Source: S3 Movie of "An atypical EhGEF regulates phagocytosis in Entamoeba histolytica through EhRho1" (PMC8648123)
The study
The authors examine EhGEF, a protein of the parasitic amoeba E. histolytica that has a lipid-binding PH domain and was picked up in a screen for partners of the small GTPase EhRho1. They ask what it does when the amoeba takes up other cells.

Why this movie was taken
Companion movies show amoebae with red blood cells and with heat-killed CHO cells. This one uses live CHO (Chinese hamster ovary) cells, to look at trogocytosis, the taking of small bites from living cells. The amoebae (trophozoites) express EhGEF with GFP at its N-terminus (green); the CHO cells are labelled with a CellTracker dye (red; the methods say CellTracker orange). Live fluorescence imaging on a Zeiss LSM780, 63x oil objective, at 35°C; single merged view. The printed clock runs from 0 to 20 s over 9 frames, about 2.5 s apart if evenly spaced. No scale is given for the movie.

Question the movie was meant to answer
Where is GFP-EhGEF in an amoeba that is interacting with a live CHO cell, and does its distribution change over time?

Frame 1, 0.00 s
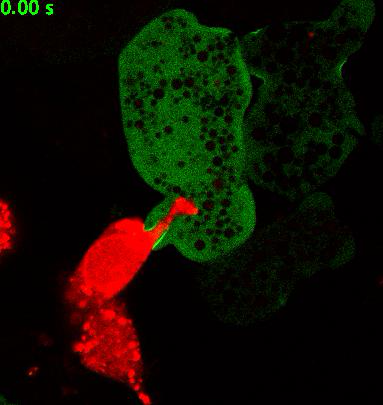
The amoeba is already partway through a bite: its cup encloses a narrow neck of CHO cytoplasm that ends in a wider lobe deep inside the amoeba. Dye runs unbroken from the CHO body through the neck to the lobe, so the fragment does not appear to be cut off yet.

From other work, *E. histolytica* grips host cells with its Gal/GalNAc lectin, and phosphoinositide and Rho-family signalling then build the actin that extends the cup, draws in a piece and closes behind it. A GEF loads Rho GTPases with GTP, and a PH domain could bring it to particular membrane lipids. The movie tests whether EhGEF sits where this machinery works, and for how long; neither actin nor lipids are labelled.

Most GFP-EhGEF is cytosolic, excluded from the many vacuoles, some of which hold faint dye, possibly from earlier meals. A smaller pool concentrates along the cup's lips, as a sharp streak on one side of the neck base and a thinner rim on the other; the membrane around the deep lobe shows no clear enrichment. This fits a role in extending or closing the cup, though one frame cannot show recruitment. A dimmer neighbouring amoeba, probably expressing less, has bright edges away from any visible CHO cell, so enrichment may not be exclusive to feeding.

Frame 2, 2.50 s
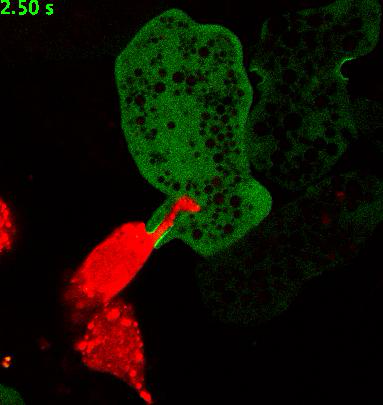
The amoeba keeps its grip on the CHO neck without finishing the bite: dye still links the CHO body to the internal lobe. The neck is already a little slimmer beside the cup's lips, and so is the lobe, which could mean squeezing or stretching, or a slight change in the plane of section. GFP-EhGEF stays on both prey-facing sides of the neck base, still longer and brighter on one than the other, while the membrane around the deep lobe shows no clear rim. Its persistence over 2.5 s suggests a maintained membrane pool, perhaps with molecules constantly exchanging with the cytosol.

Meanwhile the amoeba pushes out a broad, vacuole-poor pseudopod on the side away from its prey. This advancing edge has no sharp GFP-EhGEF line, so protrusion alone does not seem enough to concentrate the protein. In the dimmer neighbour, the bright edge has deepened into a C-shaped cup around a space without dye, possibly a macropinocytic cup or one around something unlabelled, and a second small bright notch faces the feeding amoeba. That points to inward-curved cups, rather than CHO contact specifically, as sites of enrichment.

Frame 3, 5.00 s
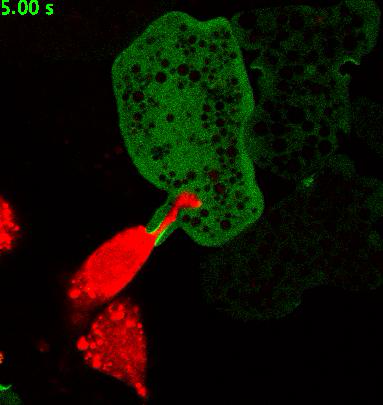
The bite is advancing slowly rather than standing still: beside the cup's lips the CHO neck carries about 40% less dye across its width than at 0 s, and the amoeba's body has begun to draw back from the prey, leaving more of the cup exposed as a sleeve. Dye still runs from the CHO body to the internal lobe, with no sign of scission. GFP-EhGEF remains on both sides of the neck, and on the vacuole-poor side arm of the cup its line seems to reach slightly further inward. That would fit a membrane pool following the zone where the cup squeezes its prey, though a small focus shift could do the same. The lobe's tip shows a small spot where dye and GFP overlap; it could be local enrichment or just overlap in depth.

The pseudopod opposite the prey has drawn back and vacuoles have moved closer to its edge, so its advance was brief while the cup stayed put on the CHO cell.

The dimmer neighbour's cup has changed shape, its signal now mainly along one lip. New bright patches appear in another dim amoeba and at the edge of a corner amoeba, neither touching a visible CHO cell. GFP-EhGEF can apparently concentrate within about 2.5 s without CHO contact, unless these patches simply moved into the plane.

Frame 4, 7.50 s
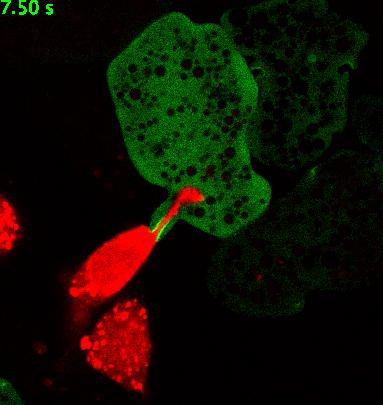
The CHO neck keeps narrowing without being cut: dye still runs from the cell body to the internal lobe, but the least dye-filled stretch, until now next to the lobe, lies just inside the cup's lips. GFP-EhGEF forms two nearly parallel lines flanking this stretch, and both reach further inward from the lips than before. This strengthens the idea that the membrane pool marks the constricting part of the cup, where Rho-driven actin would probably tighten, although a focus shift remains possible. The deep lobe still has no rim, and the overlap spot at its tip has largely faded, so it was brief or only overlap in depth.

Elsewhere the amoeba bulges out a smooth, vacuole-poor pseudopod against its dimmer neighbour, again without a sharp GFP-EhGEF line.

The neighbour's cup has narrowed and its signal weakened, yet it has been present as long as the pool at the bite, throughout the 7.5 s; the patch in the lower dim amoeba also remains. Only the corner amoeba's edge streak has shrunk to a spot. Enrichment away from CHO cells is therefore not always brief, so duration alone does not set the bite apart.

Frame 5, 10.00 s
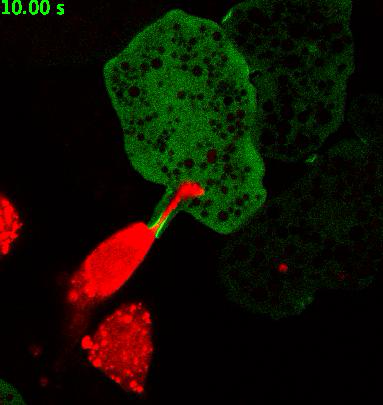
The amoeba thins the CHO neck further at 10 s without cutting it: just inside the cup's lips the dye across the neck has dropped by about another quarter, while the internal lobe has barely changed. GFP-EhGEF flanks exactly this thinning stretch, its lines reaching about as far inward as before, so the spread suggested earlier has not continued. The vacuole-poor side arm of the cup has lost its bulge and lies as a slimmer sleeve along the neck, and the amoeba's body has moved further from the CHO cell, drawing the sleeve out. The cup is probably remodelling or tightening, perhaps helped by this pull, while the membrane pool stays near the lips. A faint overlap fringe persists at the lobe's tip, still without a rim around the lobe.

In the dimmer neighbour, the far edge cup is gone and a dark vacuole lies just inside the margin, perhaps because the cup closed into a macropinosome, though it could have flattened or left focus. A new GFP-EhGEF streak marks this neighbour's margin near the feeding amoeba, and a bright patch persists where it almost touches the lower dim amoeba, both away from CHO cells. The corner amoeba's spot has disappeared.

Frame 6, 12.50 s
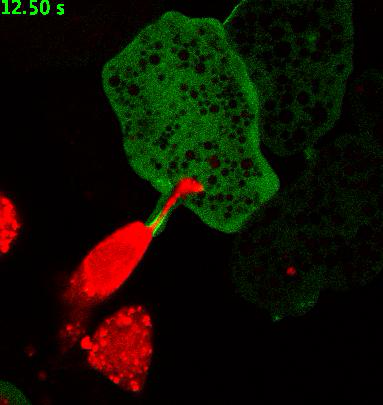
The amoeba maintains its grip while the neck goes on thinning: dye is still continuous into the internal lobe, but the dimmest stretch now sits near the inner ends of the GFP-EhGEF lines rather than right at the lips. The thin sleeve around the neck, slightly fuller on one side, shows where the pool lies: its prey-facing edge is bright and its outer edge dim. This places EhGEF at the cup's inner membrane, where a PH domain could bind local lipids and Rho signalling could tighten actin around the prey.

A broader bright patch has appeared at the shoulder where the sleeve meets the cell body. It could be new recruitment or simply thicker, vacuole-free cytoplasm in a small bulge.

On the neighbour-facing side, the amoeba pushes a blunt, vacuole-poor pseudopod into the gap between the dim amoebae, again without a sharp GFP-EhGEF line. The dimmer neighbour's margin streak has lengthened into a thin line. The patch where the two dim amoebae almost touch, now at the lower one's tip, has become weaker and more diffuse after lasting since 5 s, so enrichment without CHO contact shifts but can persist for several seconds.

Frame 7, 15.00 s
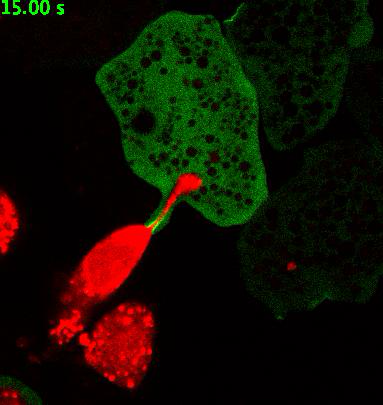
The amoeba still holds the CHO neck without severing it, but the swallowed lobe has changed from a slanted, pointed shape to a fuller, rounder bulb, about 17% larger in section. CHO cytoplasm may have been squeezed into it from the neck, or the piece may be rounding up as tension around it eases. Some focus shift probably contributes: a dye-rich cluster has become conspicuous at the CHO cell's far end. The neck is slender along most of its length, and its dye is lowest a little inside the cup's lips, at about half the 7.5 s level. GFP-EhGEF still lines both prey-facing sides, but its lines have shortened toward the lips and now reach only to about this weakest stretch. The lobe still has no rim, so the pool stays at the lip end of the constriction, where Rho-driven actin would probably squeeze.

The shoulder patch has weakened but not gone, so recruitment and thicker cytoplasm both remain possible. The pseudopod between the dim neighbours has drawn back. A large dark vacuole is sharp in the feeding amoeba where only a faint shadow lay before, so it probably drifted into focus.

The dimmer neighbour bulges out a smooth lobe on its far side without a sharp GFP-EhGEF line, while its margin streak has bent. The lower amoeba shows a thin line at a notch, and the patch in the gap between the two has gone, again away from CHO cells.

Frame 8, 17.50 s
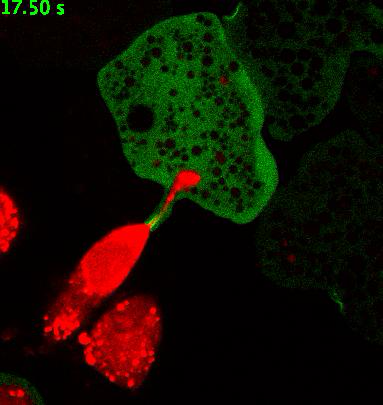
The neck is thinning faster: a little inside the lips the CHO thread has lost about half its dye in 2.5 s, though a weak trace still links the CHO body to the lobe. Squeezing CHO cytoplasm out of this stretch would be a plausible step toward scission, but the vacuoles and the lower CHO cell also look different, so a focus shift could dim the thread. GFP-EhGEF still flanks both prey-facing sides, now as short lines close to the lips that end before the faintest part of the thread, and it does not rim the lobe, which keeps its bulb shape. The pool seems to be shrinking toward the lips as the thread gives way further in.

On the side facing its dim neighbours, the amoeba pushes out a broad pseudopod. Its vacuole-free band is diffusely brighter, probably because organelle-free cytoplasm holds more cytosolic GFP-EhGEF; again no sharp membrane line forms. Both neighbours' nearby edges have drawn back.

The upper neighbour's margin streak has curved into a small hook, after four frames in nearly the same place, and the lower amoeba now carries a streak at a different stretch of its edge. Enrichment away from CHO cells moves at some sites and stays put at others.

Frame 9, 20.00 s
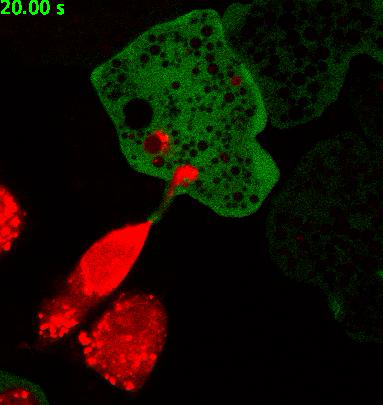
The bite may be nearing scission as the movie ends. The CHO thread between the lips and the lobe has lost most of its remaining dye, leaving only a faint trace, and the amoeba's sleeve around it is thinner. The lobe keeps its size and dye and stays near the base of the sleeve, so separation is not proven. GFP-EhGEF's paired lines have given way to a small patch at the lips no brighter than the cytosol, still with no rim around the lobe. EhGEF may be leaving as constriction finishes, but the whole sleeve has also dimmed, so it could have slipped partly out of focus.

A focus shift is likely, because a dye-rich vacuole with a bright crescent has appeared beside the lobe. It is probably an earlier bite coming into the plane, as the current lobe has not visibly shed a piece.

The amoeba's side facing its neighbours now folds inward between two pseudopods, without a sharp GFP-EhGEF line, so folding alone does not concentrate the protein here. The upper neighbour's hook has vanished, replaced by a smooth lobe, and the lower amoeba's streak has broadened and weakened. All the enriched sites, the bite's included, thus come and go over seconds.

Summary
An *E. histolytica* trophozoite holds a live CHO cell by a narrow neck, which its cup encloses and which feeds a lobe of CHO cytoplasm inside the amoeba. The bite is already under way at 0 s. The amoeba's body then draws away while its lips stay on the CHO cell: the lobe moves by more than its own length, and the exposed sleeve on one side of the neck roughly doubles. The neck thins throughout. Its least dye-filled stretch lies next to the lobe at first, but from 7.5 s just inside the lips, where dye halves by 15 s, halves again by 17.5 s and is nearly gone at 20 s. GFP-EhGEF stays along the prey-facing membrane near the lips, on both sides from the start though unequally, as parallel lines at 7.5-12.5 s, then shortening until only a weak patch is left. The lobe rounds into a bulb at 15 s. Scission is not shown, and the focus probably shifts late.

Most GFP-EhGEF remains cytosolic, and pseudopods advance without a sharp line of it. Actin, lipids and Rho activity are unlabelled, but a PH domain could hold EhGEF at particular lipids, where Rho-driven actin would tighten the cup.

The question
The movie answers partly. In the feeding amoeba, GFP-EhGEF is mostly cytosolic, with a pool about three times brighter on the cup membrane flanking the CHO neck and no clear rim around the swallowed lobe; 5, 10 and 12.5 s show this well. The distribution does change: unequal on the two sides at 0 s, reaching furthest inward at 7.5-12.5 s, shorter at 15 and 17.5 s, no brighter than cytosol at 20 s. Persistence through 17.5 s is clear. Late departure is not, because the sleeve also dims and may leave focus; in the companion movie with dead CHO cells, however, the pool does fade within several seconds of closure. Initial recruitment and completed scission lie outside the movie, and it cannot show that EhGEF is needed. This is one bite, without a GFP-only control here; elsewhere plain GFP did not concentrate during CHO ingestion (PMC9122207).

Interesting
1. The amoeba may stretch its prey as well as squeeze it. The CHO body hardly moves, while the lobe travels away with the amoeba and the CHO shoulder tapers to a point by 20 s. Traction could help thin the neck; I am fairly sure of the movement, not of the force. Test with volume imaging and force-sensing substrates, or by inhibiting myosin II.

2. Dimmer amoebae form GFP-EhGEF streaks and cups without visible CHO contact, some lasting at least 7.5 s. EhGEF may also serve macropinocytosis; another amoebic GEF, EhGEF2, sits at the tips of macropinocytic cups (PMC9173640). The streaks are clear, but their function is a guess, and folded membrane could look brighter. Test with fluid-phase dextran, a membrane marker and GFP alone.

3. The cup seems to contain two membrane zones: EhGEF lines the lip end of the neck but not the lobe, although the two are continuous. The kinase EhAGCK1 likewise marks the trogocytic tunnel and leaves the newly formed trogosome (PMC5524646), so tunnel and lobe may differ in lipids, curvature or actin. I am fairly sure of the pattern, though bright dye could hide a weak rim. Test by co-imaging phosphoinositide and actin reporters, with a PH-domain mutant and photobleaching to measure exchange.

